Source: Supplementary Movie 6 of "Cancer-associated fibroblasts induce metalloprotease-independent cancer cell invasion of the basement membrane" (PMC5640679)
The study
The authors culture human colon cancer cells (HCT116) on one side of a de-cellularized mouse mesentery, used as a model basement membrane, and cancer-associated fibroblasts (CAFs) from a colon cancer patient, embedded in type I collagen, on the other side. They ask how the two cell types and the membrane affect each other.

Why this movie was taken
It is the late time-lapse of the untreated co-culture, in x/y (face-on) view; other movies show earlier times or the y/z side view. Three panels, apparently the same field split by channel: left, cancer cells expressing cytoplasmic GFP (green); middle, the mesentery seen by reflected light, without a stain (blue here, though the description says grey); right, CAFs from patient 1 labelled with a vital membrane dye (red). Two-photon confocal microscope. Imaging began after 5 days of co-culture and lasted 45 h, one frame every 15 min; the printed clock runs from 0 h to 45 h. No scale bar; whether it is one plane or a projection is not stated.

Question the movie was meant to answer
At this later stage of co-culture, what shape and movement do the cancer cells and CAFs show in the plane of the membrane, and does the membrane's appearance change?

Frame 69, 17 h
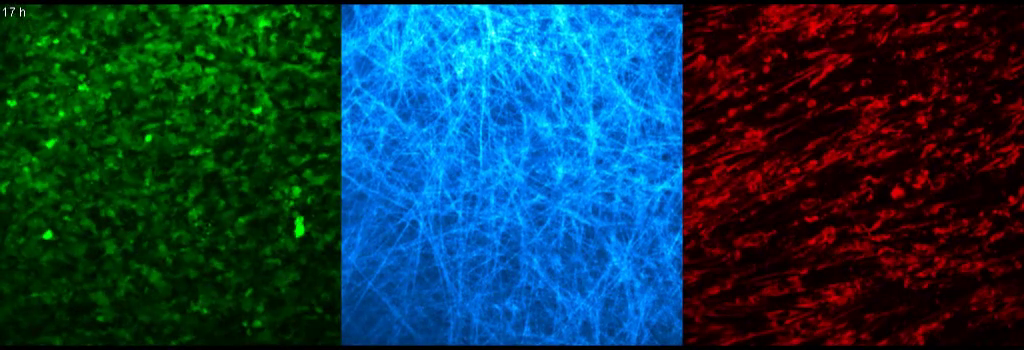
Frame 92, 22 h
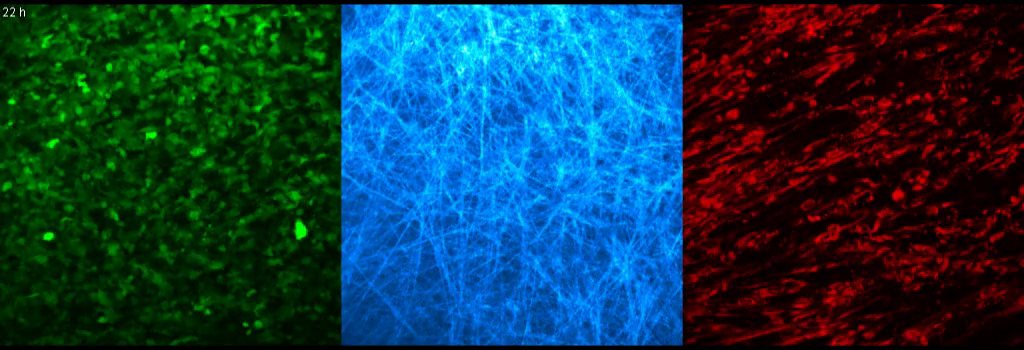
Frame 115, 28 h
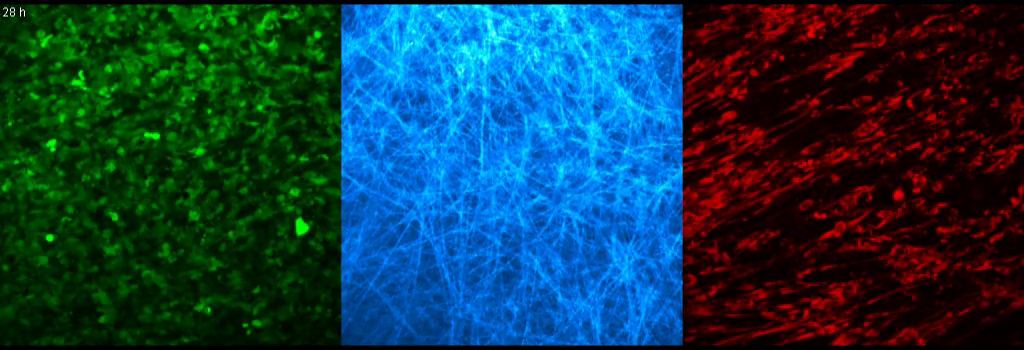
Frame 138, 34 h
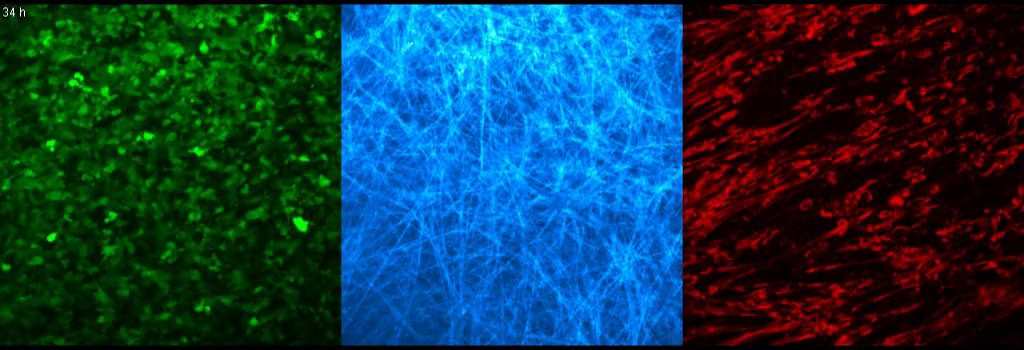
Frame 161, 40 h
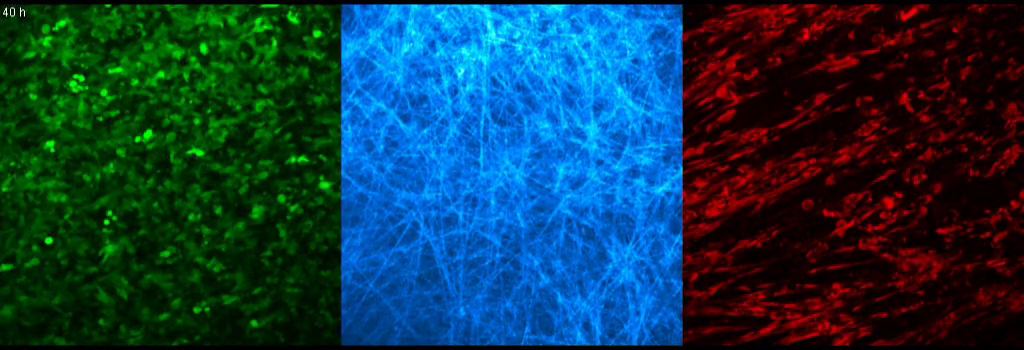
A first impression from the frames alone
A lasting bright HCT116 group sits at the centre of the spot where the CAF sheet opens. Seen: a group of GFP cells brightens from about 12 h and spreads. Over about 14 to 30 h the CAFs clear from the same in-plane position, and both the gap and the group last to 45 h. By panel geometry the group lies near the middle of the gap, not at its rim. The similar onset makes the order important. Inference: cancer cells crossing or bulging through the membrane may displace CAFs, CAFs may withdraw first and leave a permissive window, or the membrane may bow locally and bring GFP cells into focus while moving CAFs out of it. The companion side view reportedly shows GFP cells gathering on the CAF side, which makes a breach site plausible but does not locate it here.

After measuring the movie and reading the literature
Cancer cells surface where fibroblast sheet opens
In one spot of one culture, a bright group of colon cancer cells appears at the side of a place where the fibroblast sheet thins out, and a 3D film of the same sample suggests, without proving it, that these cells were already on the fibroblast side of the membrane.

Human colon cancer cells and fibroblasts face each other across a mouse mesentery. The first reader saw a bright cancer group in the centre of a spot where the fibroblast sheet opens. This is one site in one specimen.

What counts against a wider claim comes first. Of the 30 brightest late green groups, 3 lie in fibroblast gaps, where about 10 are expected by chance; newly opened areas gain no extra green (1.100 against 1.095, p 0.44). Which event leads is undecided. No raw depth stack and no movie lacking one cell type is available.

Both local events are real. Green at the group rises from 1.30 to 2.28 times the field mean, and red in the adjoining gap falls from 1.05 to about 0.4-0.5, more than fading explains. The group is in the left part of the gap, not its centre, and most of the gap gains no green in this movie. Red over the group itself partly returns late.

Depth was the missing fact. Movie 3 shows the same specimen from the fibroblast face: its red matches this movie in one of eight orientations at almost zero offset, 8.6-9.3 SD. By parallax the green around the group fits best at depth 0.25, near the fibroblasts (0.20) and below the membrane (about 0.4-0.5). The fit is modest: 1 of 11 depths scanned beat the shifted controls (0.42 against 0.37). It is also one-sided, because cells behind the membrane would be hidden in that view, and green can be exposed simply when red leaves. Green on the fibroblast face at the group rises from 0.01 of the disc (frames 13-46) to 0.39 (frame 156), though it was 0.10 at frame 2 and 0.19 at frame 178. I infer, at about 65%, that these cells had reached the fibroblast side. Movie 7 shows such events from the side, but its slice could not be placed here.

The cause of the opening is untested. Fibroblasts gathering into bands, or coincidence, explain it at least as well as cancer cells pushing them away: half-times are frames 76 and 83.

The paper reports translocation to the fibroblast side from day 6, with fibroblasts pulling the membrane. I found no opening of the fibroblast sheet in what I read; Figs 1, 2, 4 and the Supplementary Fig. 8 image were not viewed. The nearest other opened paper, PMC10618488, has fibroblast rings closing over cancer clusters. What is left as new is one local thinning beside one group. The decisive check is raw depth slices here and a count of crossing clusters with and without fibroblast loss.

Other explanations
For the cause of the gap (estimates): (a) CAFs gather into aligned bands and leave gaps on their own, about 40%. For: newly opened areas in general gain no extra GFP. Against: the group brightens from frames 46-55, before most gap loss. (b) Chance overlap of one bright cluster with one of many openings, about 30%. For: no enrichment field-wide; the site was hand-picked. Against: the local sequence and position only. (c) Invading cells push CAFs aside, about 20%. For: GFP begins before most loss in the gap, and Movie 3 shows green spreading in the gap (though exposure can explain it). Against: half-times 76 and 83 are too close, red on the group starts falling by frame 39, red partly returns on the group, and most of the gap gains no GFP in Movie 6. (d) Bowing or focus change, about 10%. For: not excluded by a projection of unknown depth. Against: membrane brightness nearly constant. Drift was judged by eye only (fibres stay in place); fading cannot give a local loss.

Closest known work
Nearest opened: PMC5640679 (source, text passages and Figs 3, 5): the same translocation to the CAF side; it places CAFs close to membrane gaps. Left as new: only that at one site the CAF sheet thins beside such a group. PMC10618488 (passages opened): CAF rings slide over and compress cancer clusters into stable buds; same two cell classes with a CAF boundary round a cluster, but there CAFs advance over it and no membrane separates them. Not opened, search openings only: PMC12110144 and PMC6769856, spheroids clearing a mesothelial layer, different cells and no prior crossing; PMC6589087, repulsion between epithelial and mesenchymal cells, mechanism untested here; PMC10869726, fibroblasts segregating from or enwrapping cancer cells.

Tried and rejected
A check failed on an import, a check returned nothing, a check failed on an array shape. Flat four-corner unwarping of Movie 3 gave no match; replaced by a 3D projection. Movie 7 placement: green gave a hit at the group's row (r 0.41), but red did not match there and another column with rescaling scored as well, so not used. Field-wide inverse GFP/CAF pattern: late only and tiny (r -0.09 and -0.07 at the finest scale), absent at coarse scale; change against change -0.02 to -0.12, p 0.05-0.27. Lag analysis inconclusive and bright-group enrichment negative. The visual impression that green fills the gap is partly display: green there was high from the start (1.53x).

